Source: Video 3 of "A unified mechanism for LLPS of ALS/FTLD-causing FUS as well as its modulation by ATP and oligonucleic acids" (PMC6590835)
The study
The authors use NMR and differential interference contrast (DIC) microscopy on purified, tag-free recombinant FUS and pieces of it, to ask what drives the protein to separate into liquid droplets and how ATP, related small molecules, a short RNA and two single-stranded DNAs affect this.

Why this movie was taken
It is one of a series of DIC movies of full-length FUS (526 residues) alone or mixed with RNA or DNA at different molar ratios. Here FUS is at 20 µM with a 12-mer RNA (UAGUUUGGUGAU) at a FUS:RNA ratio of 1:10, in 5 mM sodium phosphate, pH 6.0, with 1 mM MgCl2, at 25 °C; the methods say ZnCl2 was also added to full-length FUS. There are no cells and no fluorescent labels: the single grey panel is transmitted-light DIC of a 50 µl sample, in which droplets may appear as small bright or dark spots or rings. The black side bars are only video borders. Frame interval, duration and scale are not given.

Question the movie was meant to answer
At this FUS:RNA ratio, are droplets present, and what are their number, size and movement?

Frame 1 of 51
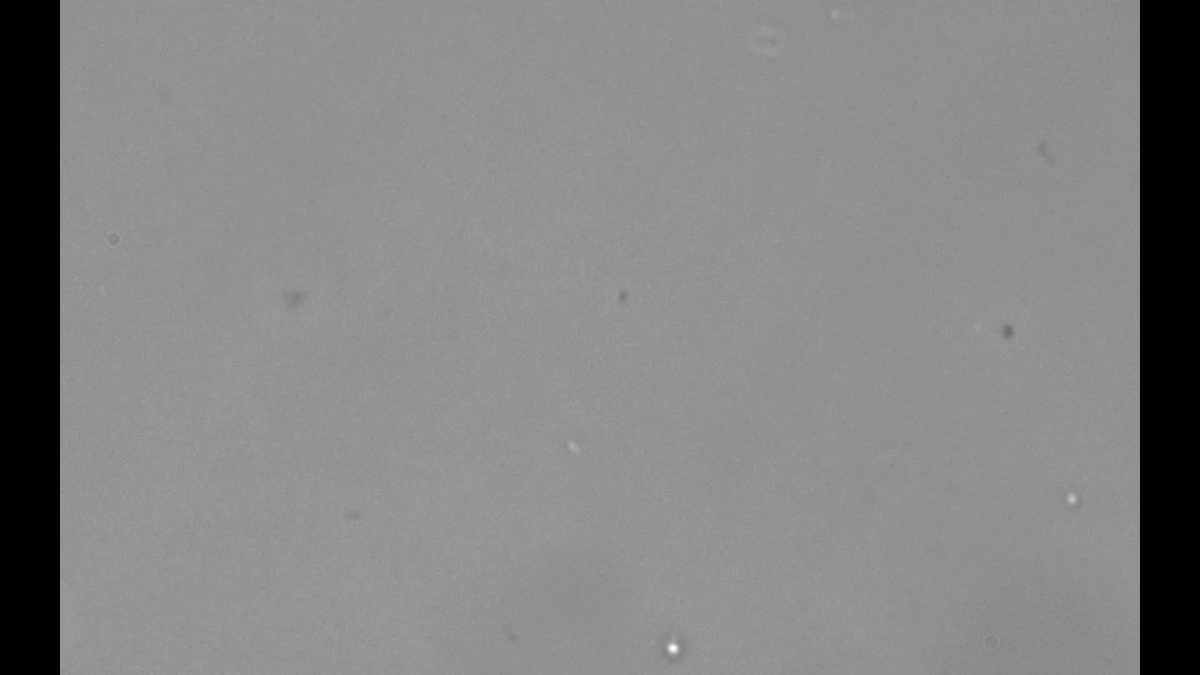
FUS is an RNA-binding protein whose Tyr-rich, prion-like N-terminal domain and Arg/Gly-rich (RGG) regions make many weak contacts with one another, while its RRM and zinc finger, along with the RGG regions, also bind nucleic acid. In other work, tyrosine-arginine contacts between chains help drive FUS to condense into liquid droplets (PMC5927716). Nucleic acid can act in two directions: a little bridges several FUS molecules and favours droplets, whereas an excess occupies the arginines, adds negative charge and dissolves them (PMC11346406, PMC13749372). Here 20 µM FUS meets about 200 µM of a 12-mer, so the experiment tests which side of that balance the mixture sits on; the added zinc would keep the zinc finger folded.

The solution is already nearly clear, with about a dozen small, scattered objects in an otherwise even field, so little FUS is in droplets large enough to resolve. A few compact bright or dark spots could be droplets at different focal depths, since DIC contrast follows refractive index and focus; two small, neat rings also appear at the same places in the FUS-alone movie, so they belong to the optics and not to the sample. The irregular, elongated objects are more probably aggregates or dirt. One frame cannot show whether RNA dissolved earlier droplets or prevented them; free diffusion or fusion in later frames would help identify true droplets.

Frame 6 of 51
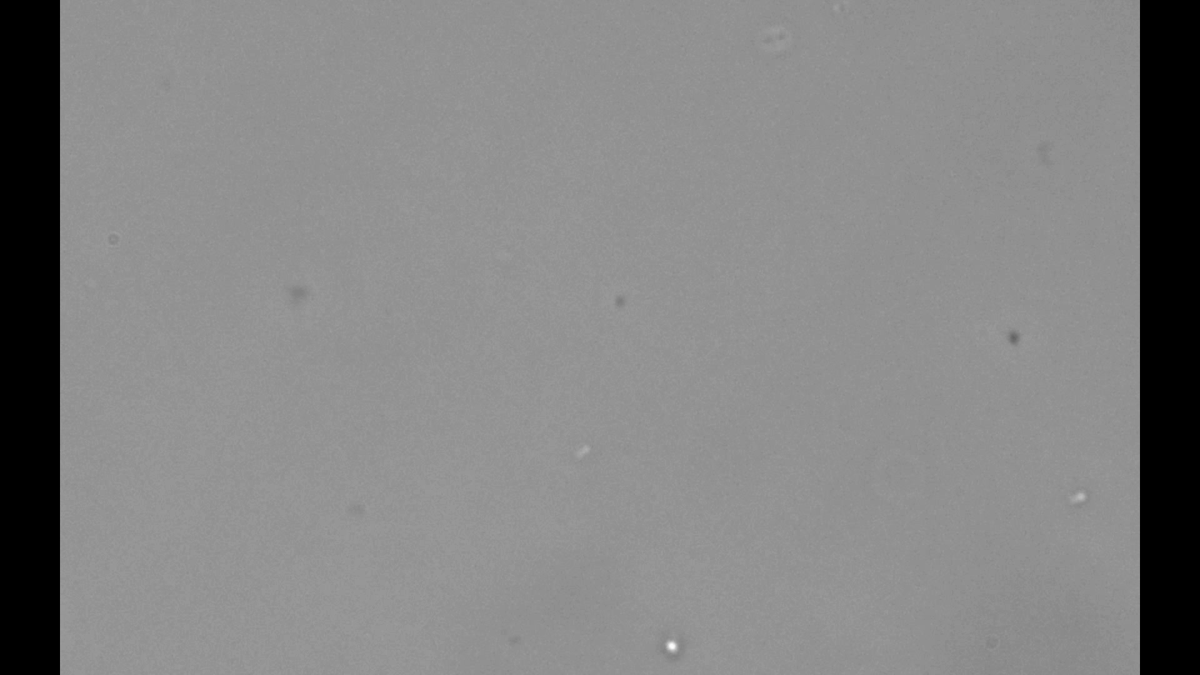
FUS stays almost entirely dispersed: no droplets appear, grow or fuse in the field, as expected if the excess 12-mer keeps the protein's RNA-binding and arginine-rich regions occupied. Absence of visible droplets does not rule out FUS-RNA complexes or clusters too small for DIC to resolve.

The few suspended particles make small steps in differing directions, which points to Brownian motion more than bulk flow. The pale elongated particle near the centre turns progressively through upright to the opposite tilt while keeping its rod-like outline. A liquid droplet of this size should be rounded by surface tension, so this is probably a solid aggregate or contaminant. The bright particle at the right also changes from a compact spot to an elongated, nearly two-lobed shape, probably by tumbling into side view; this weakens my earlier reading of compact spots as droplets. The two small optical rings hold position, so they serve as a fixed reference showing that the particles move and the image does not.

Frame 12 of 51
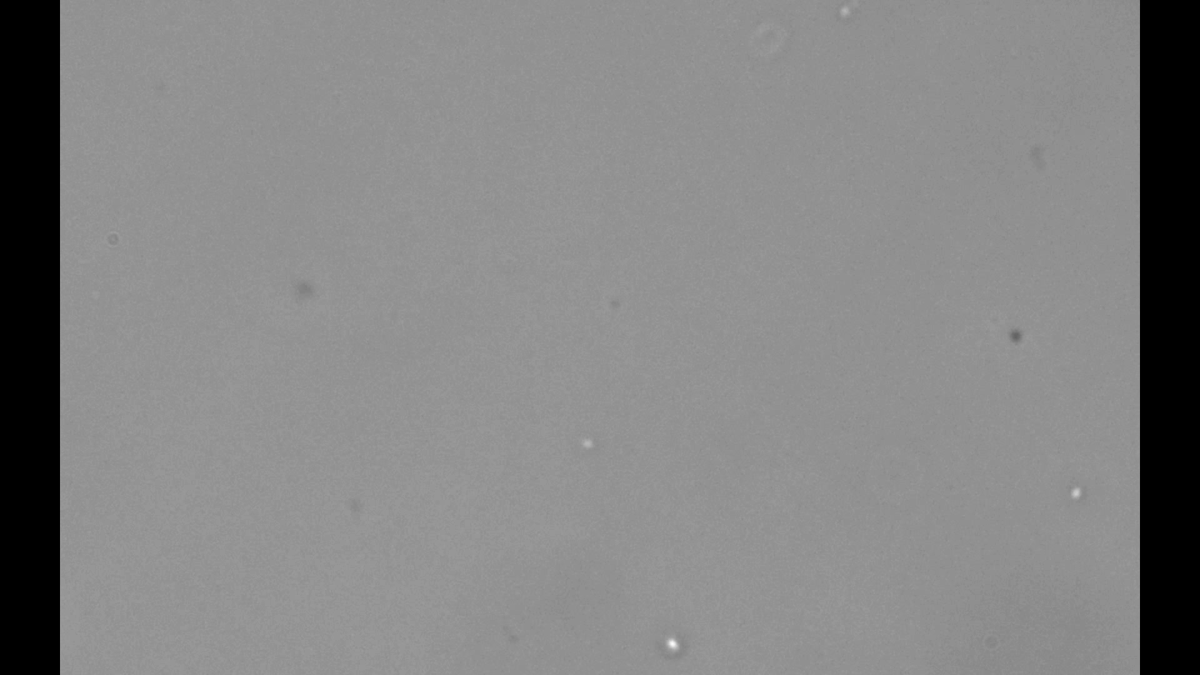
FUS remains dispersed at this RNA excess: no new droplets nucleate and none of the existing particles fuses. A FUS solution still condensing would be expected to gain or coarsen droplets, so the mixture seems settled on this timescale, probably with the 12-mer occupying the sites that would otherwise link FUS chains. The one candidate for growth is at the top edge, where a faint spot becomes a compact bright one; it was already present at nearly the same place and jitters onward from there, so it more probably diffused into focus than condensed.

The suspended particles keep jittering in unrelated directions. The pale rod near the centre swings from oblique to horizontal, then shortens to a compact spot, most simply because it has turned end-on; a liquid droplet would not be expected to regain a rod shape repeatedly. The right-hand particle likewise goes from elongated to compact. The patterned particle near the top opens into a ring, and the dark central spot fades, probably through movement in depth rather than dissolution. The brightest spot becomes slightly elongated; it is overexposed, so its outline is a poor guide to shape, and without fusion it cannot be called a droplet.

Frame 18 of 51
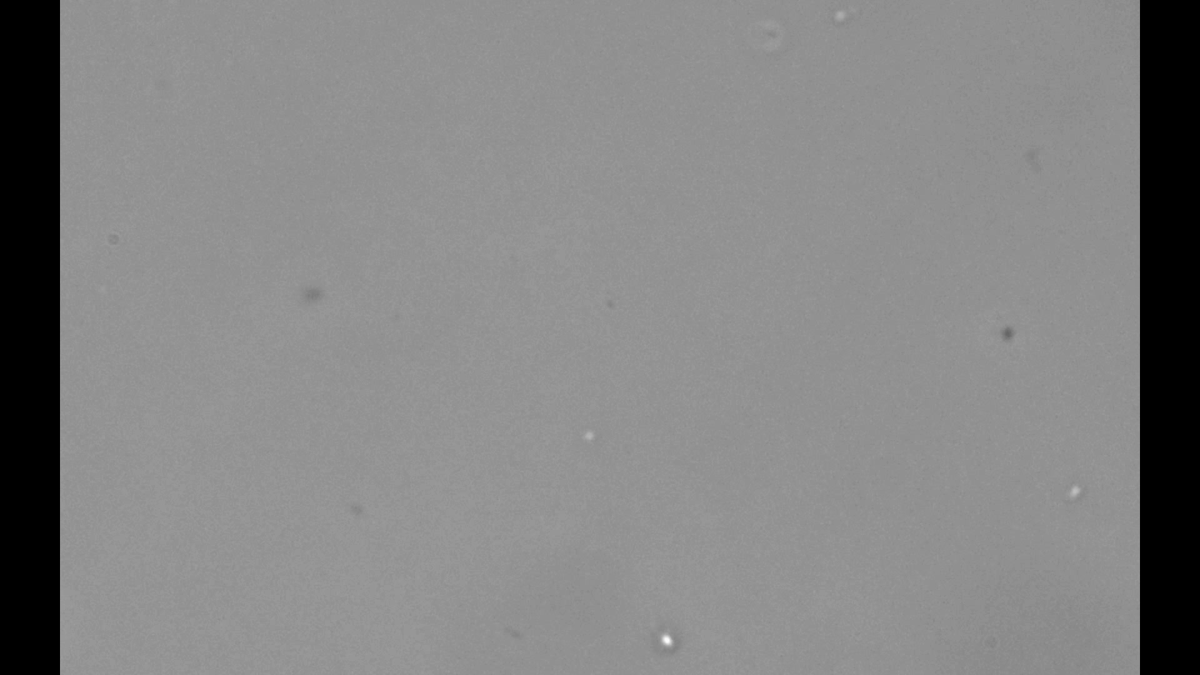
FUS remains dispersed, with no sustained droplet growth and no two particles meeting or fusing. This fits a mixture already settled on the soluble side of the RNA balance, although with so few particles, encounters would be rare and the lack of fusion says little about whether any of them is liquid. A barely visible speck left of centre is more simply a particle drifting into focus than a newly nucleated droplet.

The suspended particles take small steps in differing directions, still Brownian: the dark right-hand spot moves left while the diffuse dark patch on the left moves right. The bright right-hand particle lengthens again from its compact view, and a faint particle near the bottom becomes more rod-like, supporting tumbling, non-spherical solids. The pale central particle, however, stays compact throughout, so my end-on explanation remains unconfirmed; it may be turned end-on or have shifted in depth. The brightest particle stays slightly elongated and keeps one tilt while its neighbours turn, which suits an effect of focus or optics at least as well as tumbling; its composition is unresolved.

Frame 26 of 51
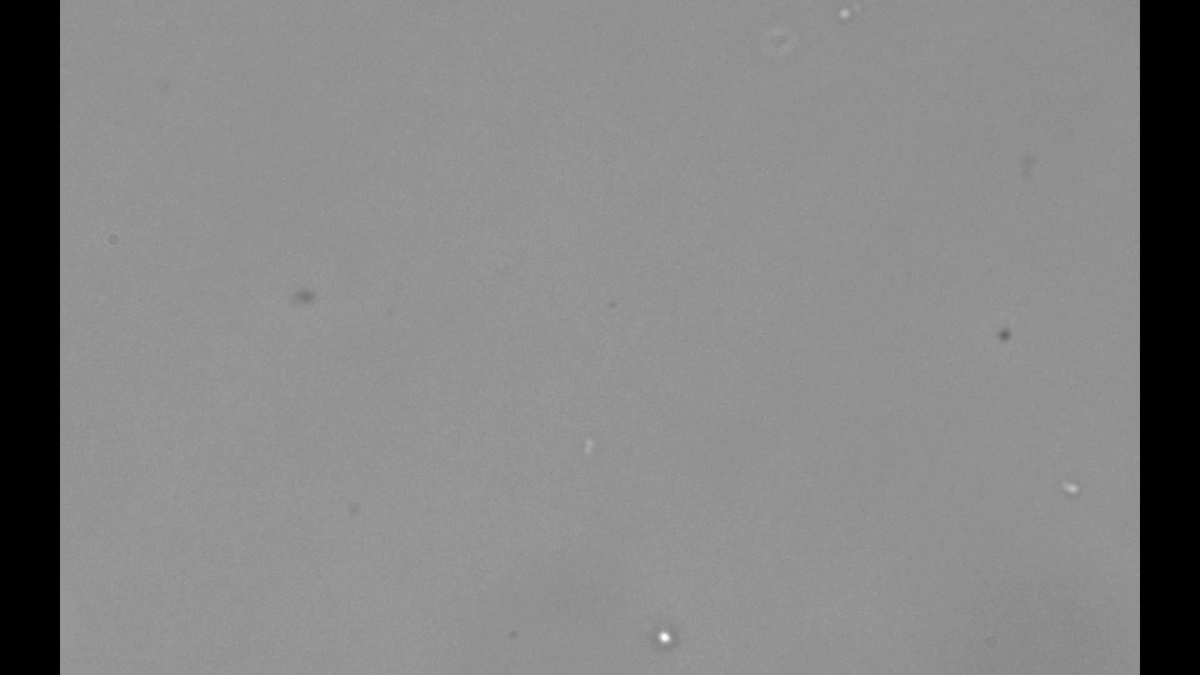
FUS stays dispersed halfway through the movie: no droplet nucleates, grows or fuses, so the mixture still behaves as if settled, with the RNA-rich side of the balance the probable but untested cause.

The pale central particle lengthens again from its compact spot into an upright rod by the next few frames and stays elongated. This supports my end-on explanation, left unconfirmed earlier, and a solid that keeps its shape; a small droplet relaxing under surface tension should not become a rod again. The bright right-hand particle stays elongated while its long axis swings to a new tilt, and the faint particle near the bottom shortens from a rod to a spot, both consistent with rotational diffusion.

The diffuse dark patch on the left, which had drifted right, now moves left, while the ring near the top moves right and down, fitting Brownian motion more than bulk flow. The brightest particle loses most of its slight elongation and looks compact again, without ever having changed its tilt; it remains unidentified.

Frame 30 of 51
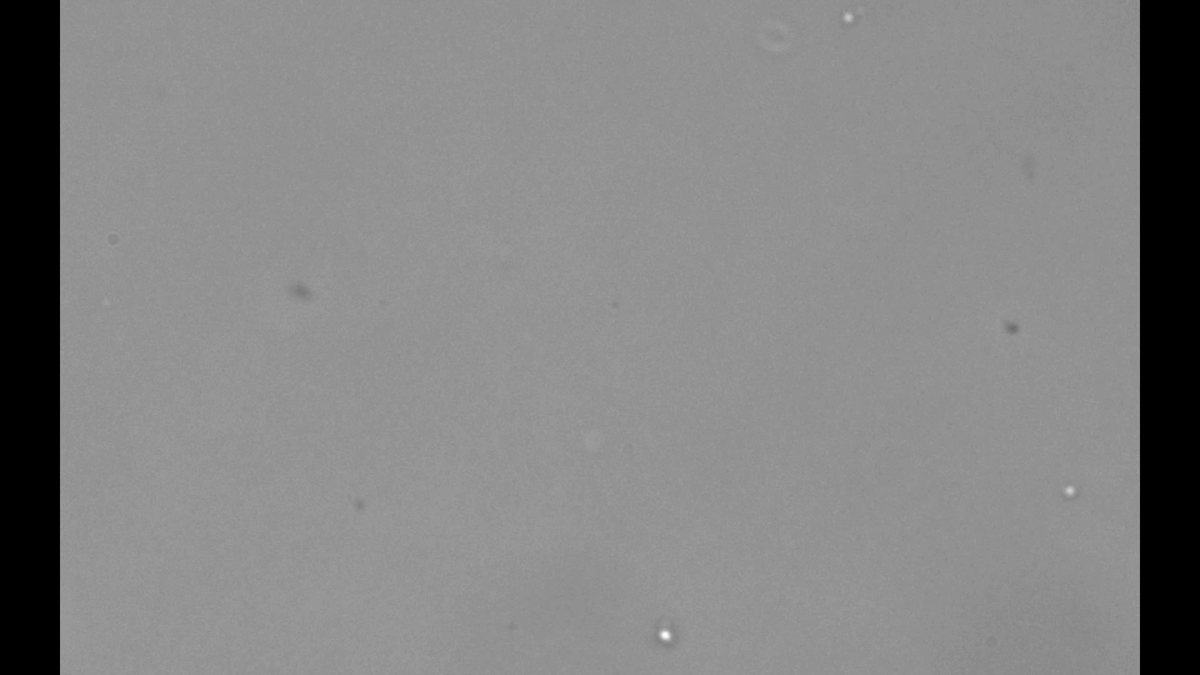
FUS remains dispersed, with no droplet nucleating, growing or fusing, so nothing suggests that the RNA-rich mixture is drifting back toward condensation.

The pale central particle goes from an upright rod to a fainter streak and then a broad, barely visible disc. It is probably diffusing out of the focal plane, perhaps while turning. Dissolution would more likely shrink it than spread it, but only its return to focus would settle this. The disc is therefore not evidence that the rod has relaxed into a round liquid droplet.

The bright right-hand particle shortens from elongated to compact and stays so, again consistent with tumbling, while the dark particle above it goes from round to slightly elongated, hinting that it too is non-spherical. Nearby particles still step independently: the diffuse left patch moves left as the small speck below it moves right, consistent with Brownian motion. The brightest particle barely moves and remains unidentified.

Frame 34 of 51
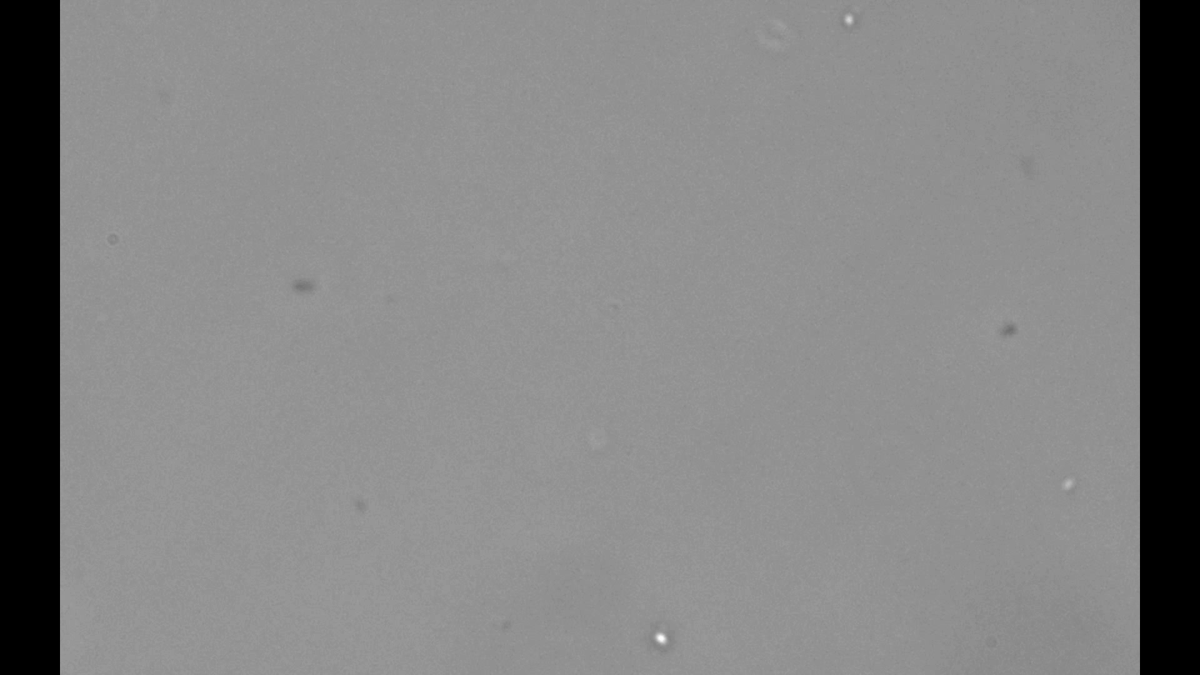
FUS remains dispersed: no droplet nucleates or grows, and the few suspended particles only diffuse and turn, so the RNA-rich mixture still looks settled on the soluble side.

The diffuse left patch swings from oblique to horizontal while staying elongated, and the dark right-hand particle reverses its tilt. This strengthens the hint that the latter is non-spherical, and both fit rotating solids better than round droplets. The bright right-hand particle lengthens again from its compact view. Even the brightest particle looks slightly elongated again, along the same axis as before; a freely turning solid should vary its tilt, so focus or the optics may be responsible.

The central particle remains a faint disc, so its presumed departure from focus is still untested. The speck at lower left dims and then partly recovers, more like movement in depth than dissolution. The bright particle at the top brightens while the faint speck beside it dims but stays visible and separate. Opposite changes in such a close pair could hint at material passing from one to the other, but with no contact seen, their shifting in focus is likelier than coarsening or fusion.

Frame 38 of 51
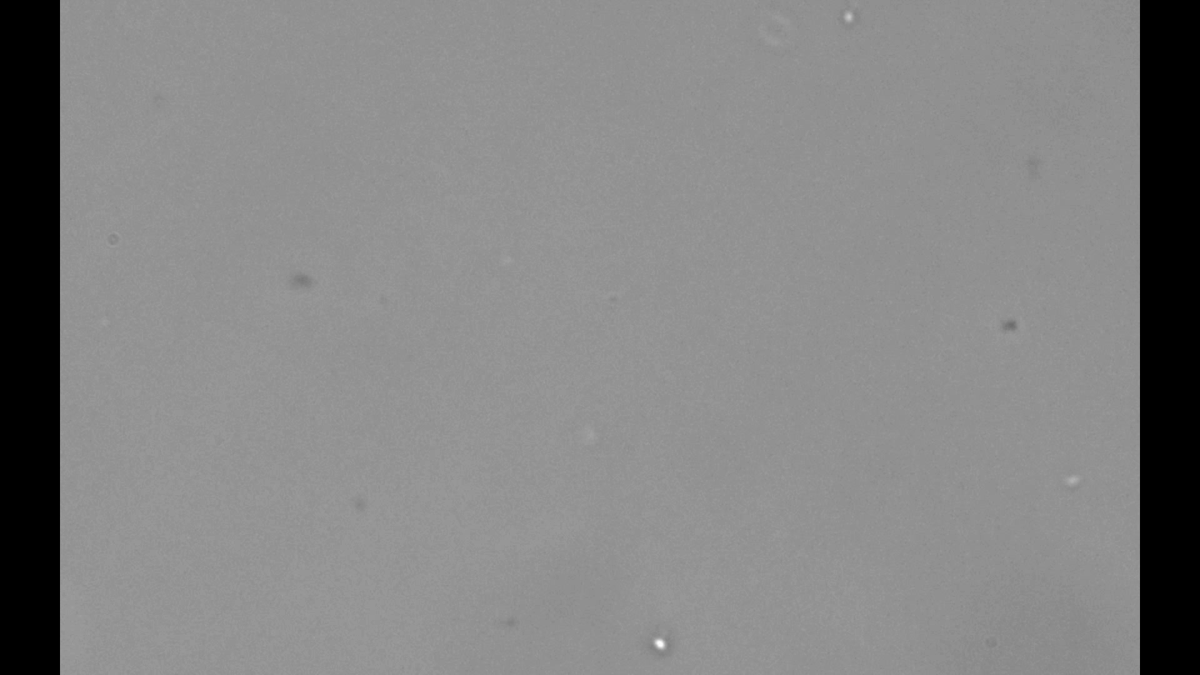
FUS remains dispersed, with no droplet growing or fusing, so the RNA-rich mixture still gives no sign of condensing.

The central particle partly recovers from a faint, broad disc to a smaller, better-defined pale spot. This supports my earlier reading that it diffused out of focus and did not dissolve or relax into a droplet, although the rod itself has not yet reappeared. A pale speck left of centre also sharpens; it was already faintly present, so it is more likely drifting into focus than nucleating. The bright right-hand particle goes from tilted to compact to nearly horizontal, and the small one near the bottom lengthens, both consistent with tumbling solids.

Many particles shift slightly the same way while the two fixed rings stay put, so weak fluid or sample drift may now be superimposed on diffusion. The brightest particle moves the opposite way and a few others differ, so independent Brownian steps still contribute.

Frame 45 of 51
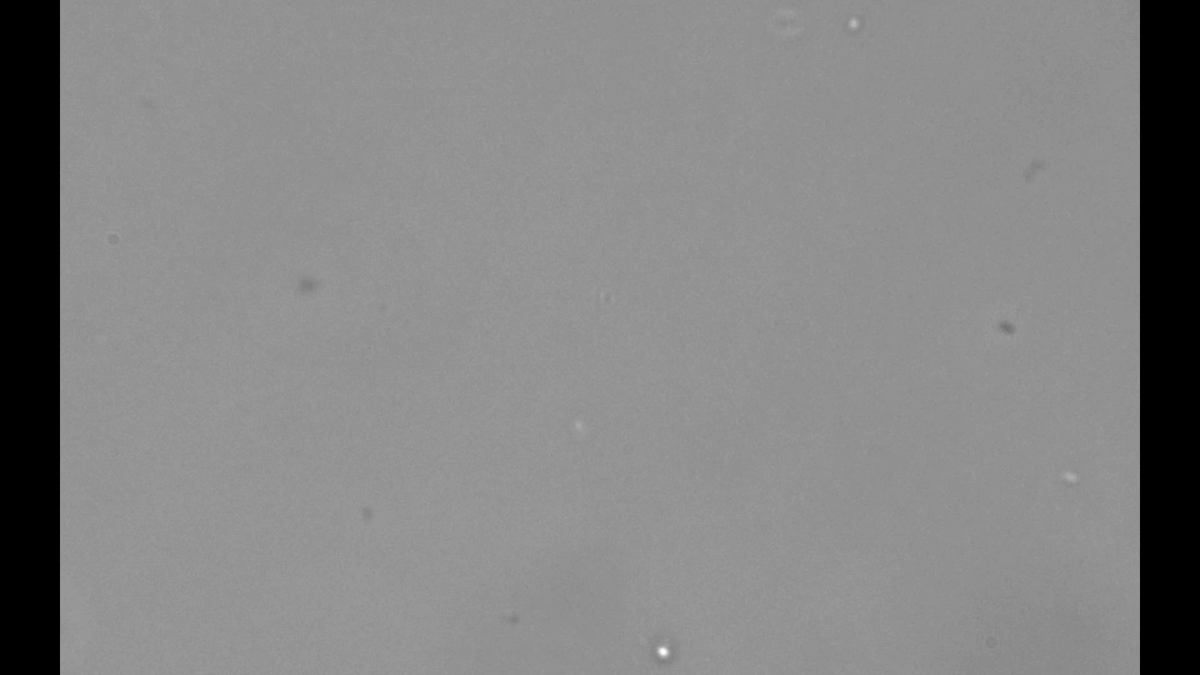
FUS remains dispersed, with no droplet growing or fusing, so the RNA-rich mixture still shows no return toward condensation.

The central particle first spreads back into a faint disc, then in the current frame sharpens into a small, bright, slightly upright spot. Coming back from a disc is what a particle moving through focus would do, so this further weakens dissolution; the elongation hints at the earlier rod, though not its full length. The pale speck left of centre first sharpens into a compact bright spot and then is abruptly lost in the current frame. Taken alone, the sharpening could pass for a growing droplet, but a droplet should not vanish so suddenly in a settled solution, so passing through focus remains the better reading.

The faint upper-right particle changes from an upright smear to an oblique, kinked shape, and the bright one below reverses its tilt, both expected of tumbling irregular solids. The particles now step in divergent directions while the two fixed rings hold still, so the shared drift I suggested last time was not sustained and Brownian motion dominates.

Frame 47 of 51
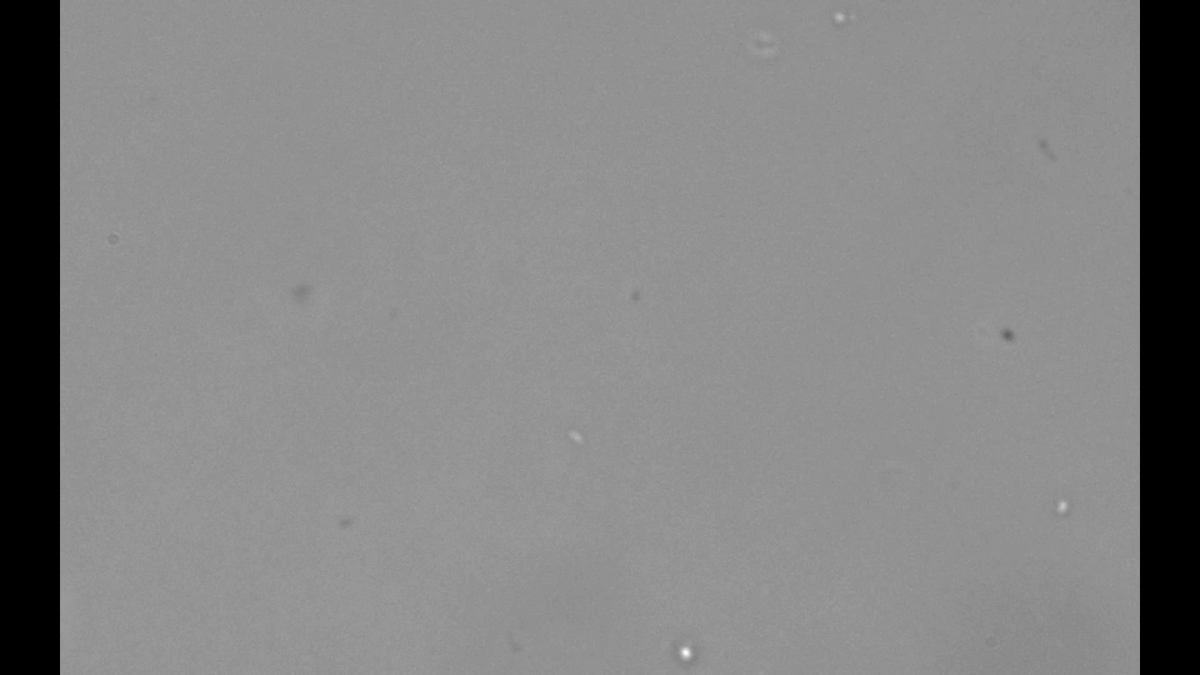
FUS is still dispersed in this frame, but the sequence is broken here, so the change since the last view cannot be read as something the mixture did. Nearly all the suspended particles jump at once, on average several times farther than their usual step, in different directions, while the optical rings stay fixed. Brownian motion does not speed up for a single step in an undisturbed solution, and a sudden flow would carry the particles the same way. The arrangement instead lies closer to that of the opening frame, with the central rod oblique, the upper-right particle bent the same way as then and a dark spot again above the centre. The recording has therefore probably looped back to its start.

The central particle's return from a soft spot to a clear, oblique rod thus falls across the break and does not test whether it left focus and came back. The compact view of the bright right-hand particle and the opposite tilt of the upper-right one cannot be counted as tumbling either, nor the dark spot as a newly nucleated droplet. What the frame does show is the same sparse set of particles and no abundant droplets.

